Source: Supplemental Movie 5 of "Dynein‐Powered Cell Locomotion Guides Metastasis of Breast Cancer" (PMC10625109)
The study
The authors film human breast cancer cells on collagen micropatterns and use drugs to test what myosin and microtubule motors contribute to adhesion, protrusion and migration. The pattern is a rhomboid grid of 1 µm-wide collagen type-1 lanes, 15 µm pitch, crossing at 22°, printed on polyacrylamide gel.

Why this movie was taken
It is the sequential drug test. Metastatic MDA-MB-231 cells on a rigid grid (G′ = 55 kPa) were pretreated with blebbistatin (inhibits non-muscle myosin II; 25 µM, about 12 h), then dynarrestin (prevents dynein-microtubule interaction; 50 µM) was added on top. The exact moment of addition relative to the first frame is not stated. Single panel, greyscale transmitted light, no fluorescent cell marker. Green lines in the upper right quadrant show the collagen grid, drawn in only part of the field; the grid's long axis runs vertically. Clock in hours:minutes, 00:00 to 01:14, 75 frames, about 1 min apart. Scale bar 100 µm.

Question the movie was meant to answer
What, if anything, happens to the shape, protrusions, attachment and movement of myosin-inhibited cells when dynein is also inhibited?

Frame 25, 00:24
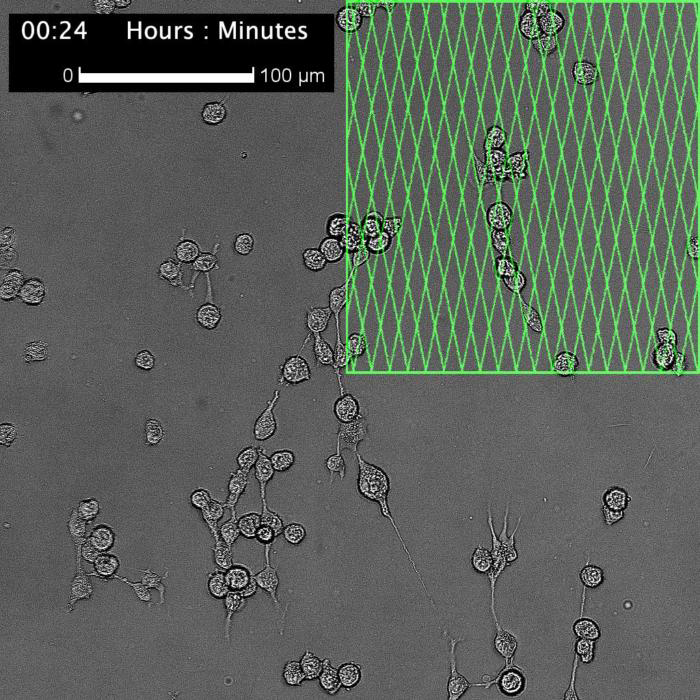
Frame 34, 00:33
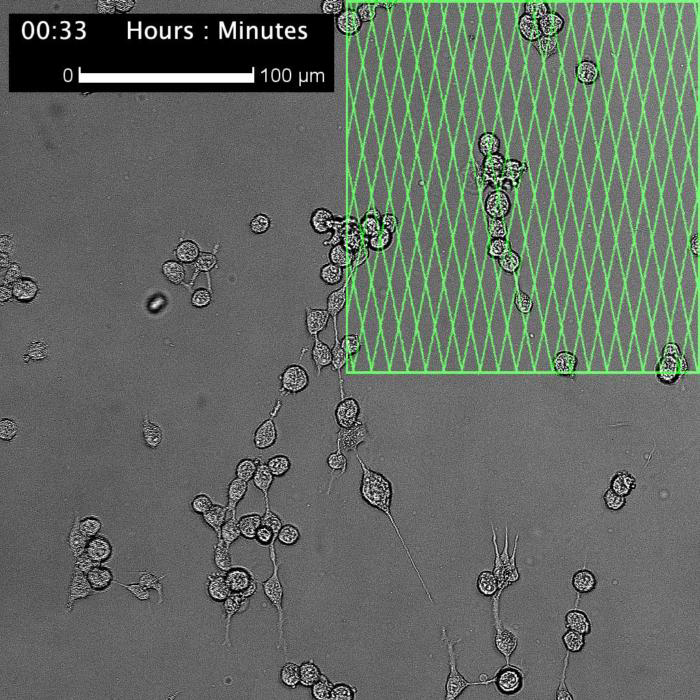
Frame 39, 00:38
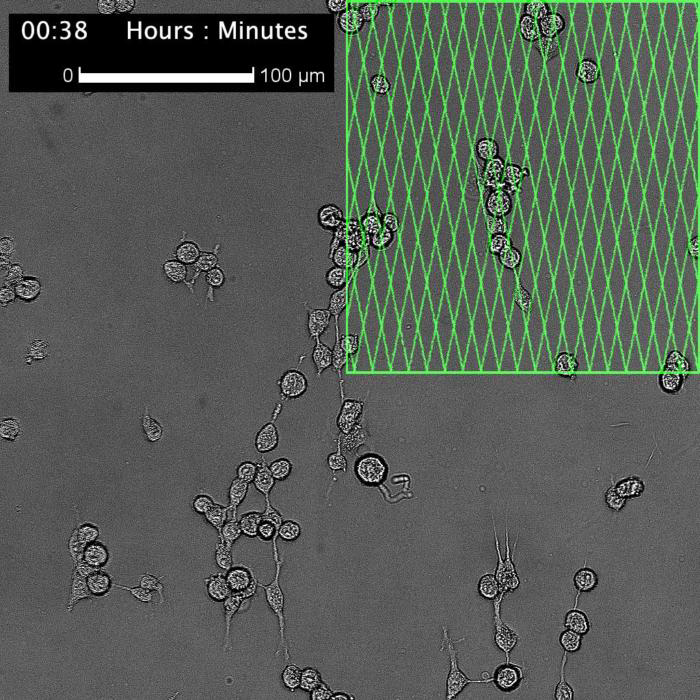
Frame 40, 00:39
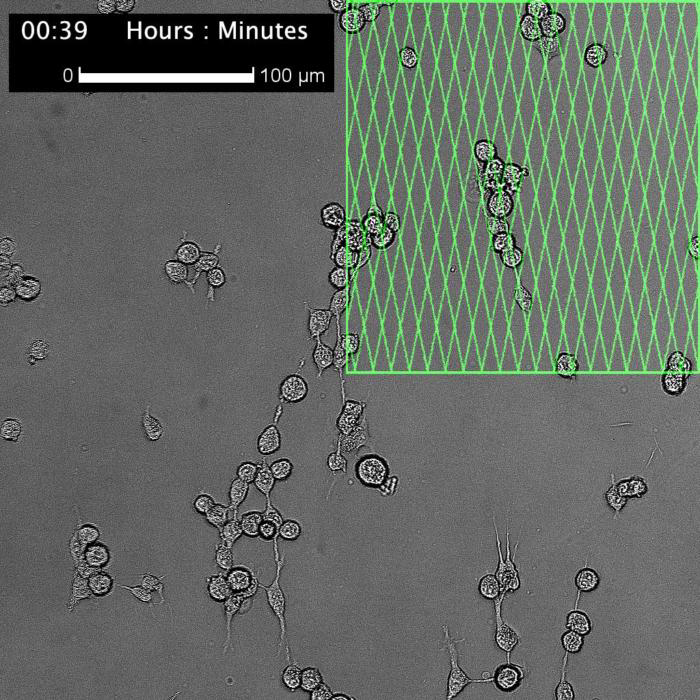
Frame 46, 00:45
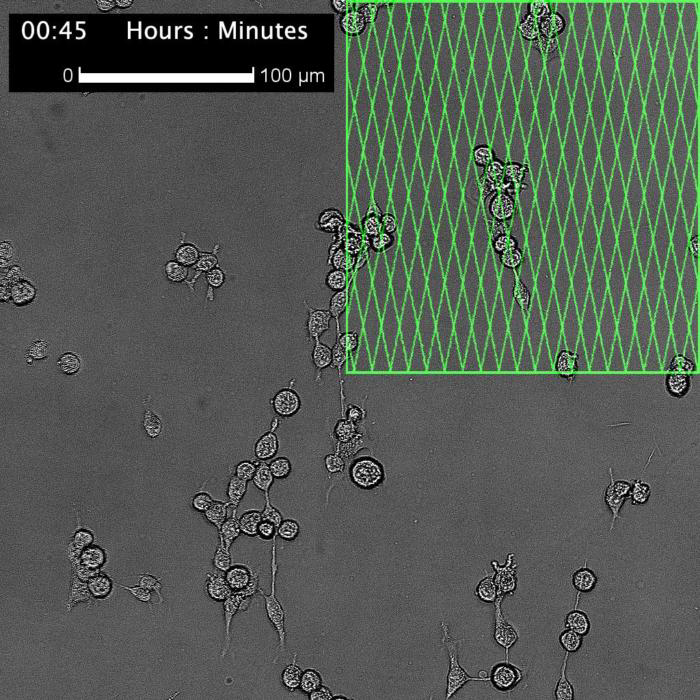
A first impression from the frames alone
A compact doubly inhibited cell re-extends at both ends with no neighbour to pull it. Seen: the cell is compact around 00:24, has an upper process by 00:55, and extends both ends by 01:13 while its body edges a few micrometres toward the upper one. Inference: collapse is reversible in at least some cells. Actin-driven, dynein-independent protrusion, falling drug activity or adaptation could each explain it. It limits any claim that dynein is strictly needed for protrusion.

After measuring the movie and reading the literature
Some doubly drugged cells grow processes again
After two force-making motors were targeted by drugs and cancer cells shrank, 8 of 21 attached cells or clumps in one movie grew new thin processes within 74 minutes, although the source paper describes only loss of protrusions, arrest and detachment.

What caused the regrowth is untested: there is no motor readout, no vehicle-addition control, no drug refresh and no second movie of this treatment. What follows is first what is seen, then what is inferred.

Seen. One isolated cell begins as a forked spindle, shrinks to about 19 um by 24 min, and grows again. Two short upper processes come and go; from about 53 min one lasts, a lower one joins it, and the cell ends about 49 um long (by eye). Its body moves about 10 um upward while fixed debris stays within 2 px in 12 of 14 sampled frames. Focus is steady after ten minutes.

Among 21 attached cells or clumps, compared by eye at 26, 48 and 72 min, 8 grew a new process, 6 kept or lengthened one or were unclear, and 7 showed no recovery. Only 2 of 21 went from process-free to extended at both ends, and only the target did so without touching another cell. A field-wide area measure shows no clear net recovery, though it also misses the target's thin processes. So the claim is recovery in some attached cells of one movie, not of the population.

Against the paper. The text says disabling both motors gives complete loss of protrusion and adhesion, then detachment. It images the state at 5 min and prints 'Cell detachment' or 'Arrest and detachment' instead of lengths, tracks and directions. The late part of its own movie does not fit 'complete'.

Inferred. The paper itself shows these cells shrinking for 11 min after blebbistatin alone and then regrowing. I therefore favour a partly passing acute collapse, by drug loss or adaptation (0.5). A serious rival is protrusion that does not need full dynein activity: cells with CC1 plus blebbistatin remain attached and about 55 um long, close to the 49 and 53 um of the two cells measured here (0.25). Return of myosin is also open, since dynarrestin alone gives about 60 um and the addition step is not described in the passages read (0.15). Dynarrestin has another reported target in breast cancer cells.

Thus 'collapse is reversible in some cells' is supported by 8 of 21. 'Dynein is not strictly needed for protrusion' is not shown. New compared with PMC10625109 is only regrowth in the double-drug state. Refreshing both drugs at 30-40 min, a vehicle addition over blebbistatin, and dynein cargo tracking in the same cells would decide it.

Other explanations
1. Modest protrusion that does not need full dynein activity (actin- or kinesin-driven), drugs still acting. FOR: in the paper's own blebbistatin-treated cells, dynein-binding CC1 expression leaves cells attached with mean length about 55 um, n = 55, versus about 140 um in wild type (Fig. S4c; text); the two cells measured here regrow to about 49 and 53 um. AGAINST: CC1 is a chronic, partial block; two cells only; lengths were still changing at the end; no proof dynarrestin is active. About 0.25.
2. Myosin returned (blebbistatin lost or diluted at the addition). FOR: dynarrestin alone leaves cells about 60 um long; the Methods passages read do not describe the addition step. AGAINST: treatment is described as dynarrestin over blebbistatin; the target's processes are thin and forked, not polygonal. About 0.15.
3. The initial collapse is a handling, solvent or cooling shock. FOR: begins with the recording and its focus change; no vehicle-addition movie. AGAINST: long duration, detachment. About 0.1, overlapping the best explanation.
4. Focus, drift, wrong cell: excluded by tracking, steady focus and the needle. Below 0.02.
5. Pulling by a neighbour or re-use of old retraction fibres. Pulling unsupported for the target; in the other 7 units cell contact exists or was not excluded. The target's upper tip passes beyond its first-frame fork (y 362 vs about 390), but re-use of adhesive lanes cannot be excluded.

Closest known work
PMC10625109 (opened), nearest: same cells and grids; reports collapse then regrowth after blebbistatin alone (S3a) and about 55 um lengths with CC1 plus blebbistatin (S4c). Left as new: regrowth after collapse in blebbistatin+dynarrestin, for which it reports only collapse and detachment.
PMC6510450 (opened, keyword passages): dynarrestin/LDC3 in SKBR3 breast cancer cells also targets PTPIP51; its effect on PTPIP51-dynein contact reverses between 500 nM and 10-50 uM at 24 h and is absent at 1 h. No protrusion recovery; a caution about 50 uM.
PMC4886532 (abstract only): blebbistatin is poorly soluble above 10 uM and blue-light sensitive.
PMC4491617 (abstract only): ciliobrevins as acute dynein inhibitors.
Searches found no report of regrowth under combined myosin and dynein inhibition. The original dynarrestin paper did not come up, so its reversibility data are unchecked.

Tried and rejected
Phase correlation on a needle patch gave spurious shifts up to 22 px; replaced by template matching. Segmentation drops thin late processes, so final lengths are by eye. The field-wide area measure shows no clear recovery and misses the target, so it is reported but not decisive. I withdrew two arguments from the first draft: Movie 6 as a matched negative (different drug and gel, frozen frames), and CC1 as evidence purely against dynein-independent protrusion (S4c partly supports it). Movie 4 could not be opened. No CC1 lengths were measured from Movies 7 and 8.

